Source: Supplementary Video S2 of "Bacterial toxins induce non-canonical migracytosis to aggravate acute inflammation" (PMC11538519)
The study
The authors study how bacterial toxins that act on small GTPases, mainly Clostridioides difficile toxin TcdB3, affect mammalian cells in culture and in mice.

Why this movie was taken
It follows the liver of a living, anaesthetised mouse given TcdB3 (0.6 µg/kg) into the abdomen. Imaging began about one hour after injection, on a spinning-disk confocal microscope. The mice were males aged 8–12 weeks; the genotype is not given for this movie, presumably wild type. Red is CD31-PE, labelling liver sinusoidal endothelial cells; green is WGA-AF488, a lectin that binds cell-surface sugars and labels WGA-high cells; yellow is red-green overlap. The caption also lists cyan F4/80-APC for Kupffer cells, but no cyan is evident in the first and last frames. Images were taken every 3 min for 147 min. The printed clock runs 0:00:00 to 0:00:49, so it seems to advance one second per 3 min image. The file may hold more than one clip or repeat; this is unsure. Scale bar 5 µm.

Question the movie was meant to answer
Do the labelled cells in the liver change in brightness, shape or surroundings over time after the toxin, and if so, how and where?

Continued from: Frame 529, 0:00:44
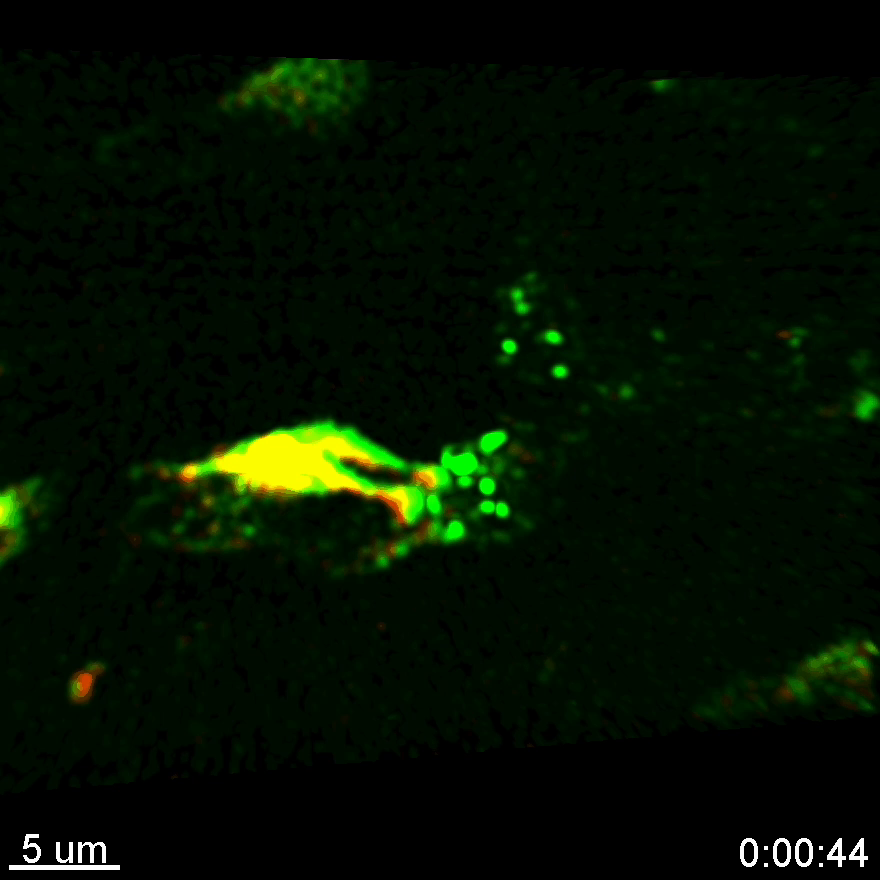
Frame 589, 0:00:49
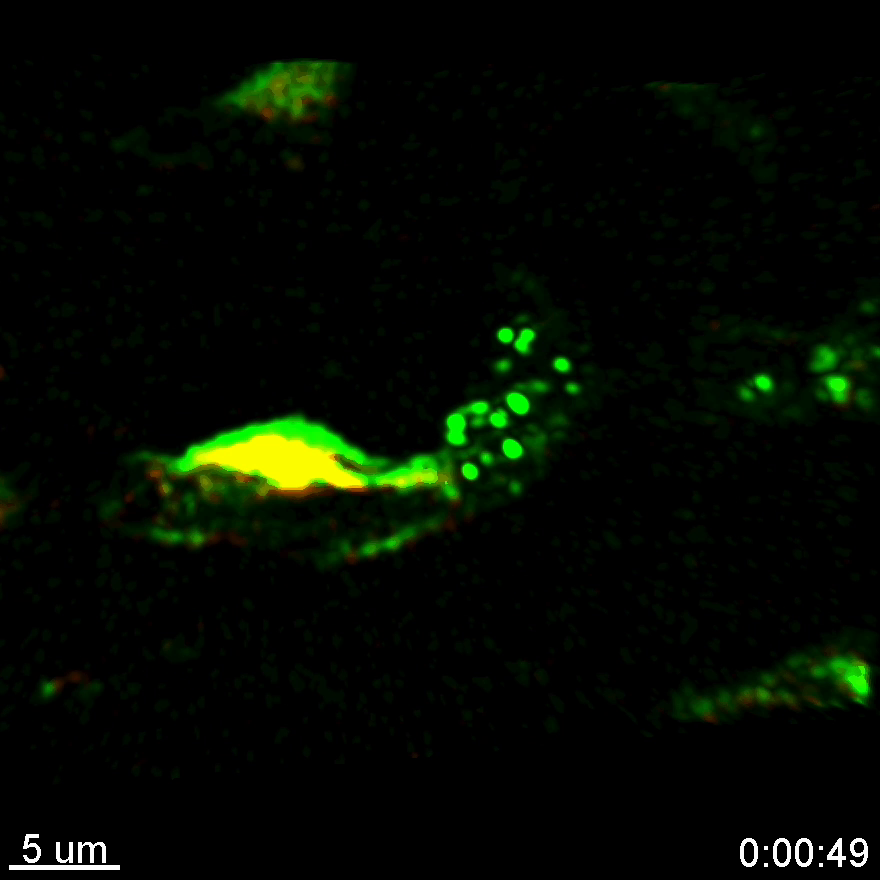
The attached structure on the sinusoid's inner wall closes its fork over these 15 minutes. The slit is largely lost in the first 3-min step and only partly hinted at later, so I was wrong that the two layers were now kept. Midway a small dark pocket opens under its upstream end and then closes. A dome about 9 by 3 µm remains, with a weaker, WGA-richer tail. A sinusoidal endothelial cell is itself up to about 5 µm thick at its centre (PMC7396565), so a contracted endothelial cell body fits this size as well as a fold or attached cell. The final WGA cap could reflect unequal sugar exposure or movement between exposures. The facing wall becomes traceable again as a strip about 5 µm long, so its earlier fading was not lasting loss. The stretch upstream does not recover: about 6 µm stays almost unlabelled.

At the bend, crowded WGA puncta separate and spread along the far arm, and others become clearer in the neighbouring vessel segment. Over the whole movie, WGA shifts from mesh to discrete puncta while membrane accumulates on the inner wall and the straight stretch upstream loses its label. Retraction of a cell toward the dome, leaving WGA-bound vesicles behind, would link all three; endosomal uptake, a fold and a moving focal plane could also produce them separately. Without pre-toxin or untreated imaging, none can be assigned to GTPase inactivation.

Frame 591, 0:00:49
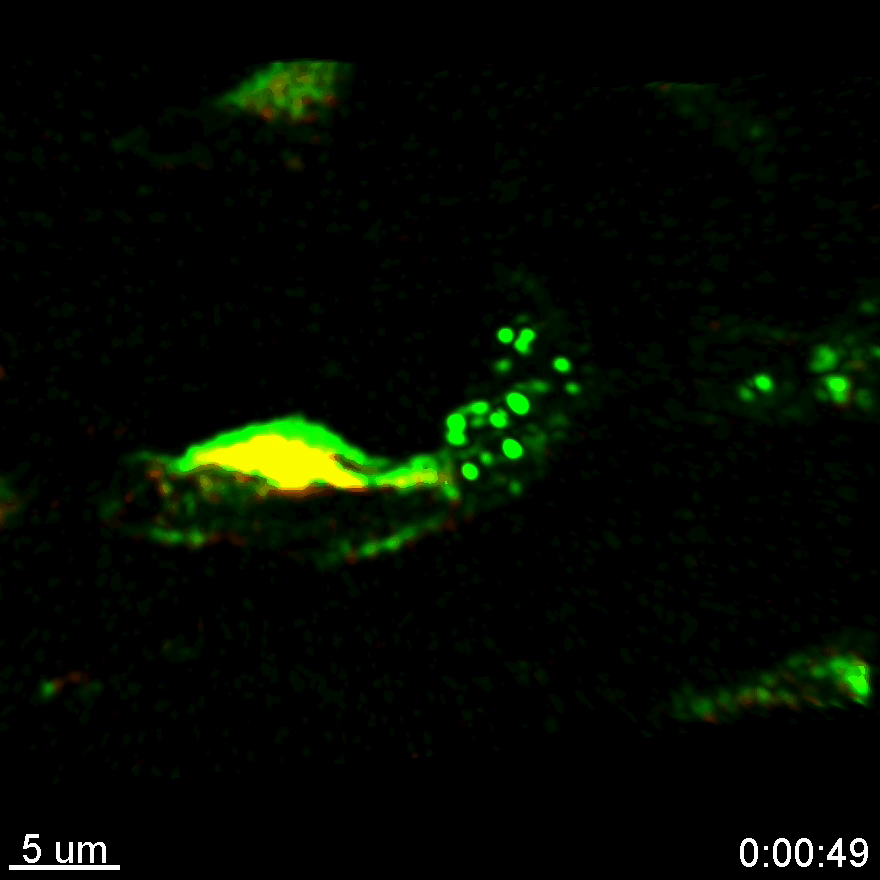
The sinusoid shows no new biological change here: the wall-attached dome, its tail, the facing wall and every WGA punctum are the same, and the clock has not advanced. This is the last 3-min image held on screen, so it cannot be taken as evidence that the structures have become stable or that vesicle movement has stopped.

The sinusoid is therefore last seen with a CD31–WGA body on its inner wall, a dark lumen between it and the facing wall, separate WGA puncta at the bend, and almost no label on the stretch upstream. Whether that stretch is still an open tube cannot be told from these labels. A narrow slit still separates the WGA cap from the mixed-label body near the tail, so the two layers have not fully merged, which fits an endothelial fold or a flattened cell. Whether TcdB3 contributed to the membrane build-up, the upstream loss or the puncta remains open.

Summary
Sinusoidal endothelial cells form the thin wall between blood and hepatocytes. TcdB3 inactivates Rac and some Ras-family GTPases but spares RhoA, so cultured cells lose adhesions and round up (PMC3564072, PMC4690124); the movie asks what labelled liver cells do. At 0:00:00, about an hour after injection, two walls are traceable: CD31 dominates much of the straight stretch, and WGA forms a fine mesh at the bend. By 0:00:02 (6 min) a CD31–WGA knot about 2 µm across sits on the inner wall. It becomes a wedge by 0:00:10 (30 min), joins a strut bounding an oval lumen by 0:00:20 (60 min), and ends as a dome about 9 by 3 µm, its edges repeatedly forking and closing. Meanwhile the straight stretch upstream loses about 85% of its CD31 by 0:00:17 (51 min), and from 0:00:31 a nearly unlabelled stretch, about 6 µm long at the end, usually separates the dome from the vessel beyond. WGA resolves into round puncta by 0:00:20, which dominate the bend by 0:00:36 (108 min). A dark lumen remains under the dome, but an open tube cannot be traced upstream.

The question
Partly. The labelled cells do change: overlap spreads and thickens on the inner wall (0:00:00, 0:00:10, 0:00:20, 0:00:49), CD31 and WGA nearly vanish from the straight stretch (0:00:00 against 0:00:31), and WGA shifts from mesh to puncta at the bend (0:00:00 against 0:00:36). The upstream loss is not general bleaching, because the dome and other vessels keep or gain label; a changing focal plane, which brings a new patch into view, is still possible. No endothelial break or lasting cell arrival is established. The movie does not show that TcdB3 causes any of this. It has no pre-toxin or untreated sequence, follows one small region, and includes drift and saturated overlap. With no evident F4/80 signal, it says nothing about Kupffer cells.

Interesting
1. Large WGA puncta, up to about 1 µm, carry little CD31, and a group on the far arm holds its place within about 1 µm of the tissue for 90 min. The video's caption calls this migrasome formation: WGA labels migrasomes strongly (PMC6389894), the size fits their 0.5–3 µm (PMC11103717), and in this study's culture movie a TcdB3-treated cell contracts and leaves vesicles on retraction fibres. Here no fibre or release is resolved, some puncta move about 2 µm, and endothelial endosomes would look alike. Sure they are discrete bodies; unsure whether they lie inside or outside a cell. Test with a Tspan4 reporter, an endosome marker, dextran and vehicle-injected mice.

2. Label leaves the upstream wall while it accumulates in the dome. One cell could be retracting toward one site and leaving the puncta behind; weakened adhesion with RhoA still active could favour that. Low to moderate confidence, since depth change could explain the loss, and a fold, platelet or leukocyte the dome. Test with z-stacks, a genetic endothelial membrane reporter, CD41 and CD45 labels, and a glucosyltransferase-dead toxin.

3. A strut across the lumen weakens and re-forms while bounding an oval of similar size, until it weakens for good near 0:00:31. It could be a flexible endothelial partition or the edge of an unlabelled cell, perhaps altering flow. Moderately sure it recurs; unsure of identity. Test with a nuclear dye, plasma tracer and faster volumetric imaging.

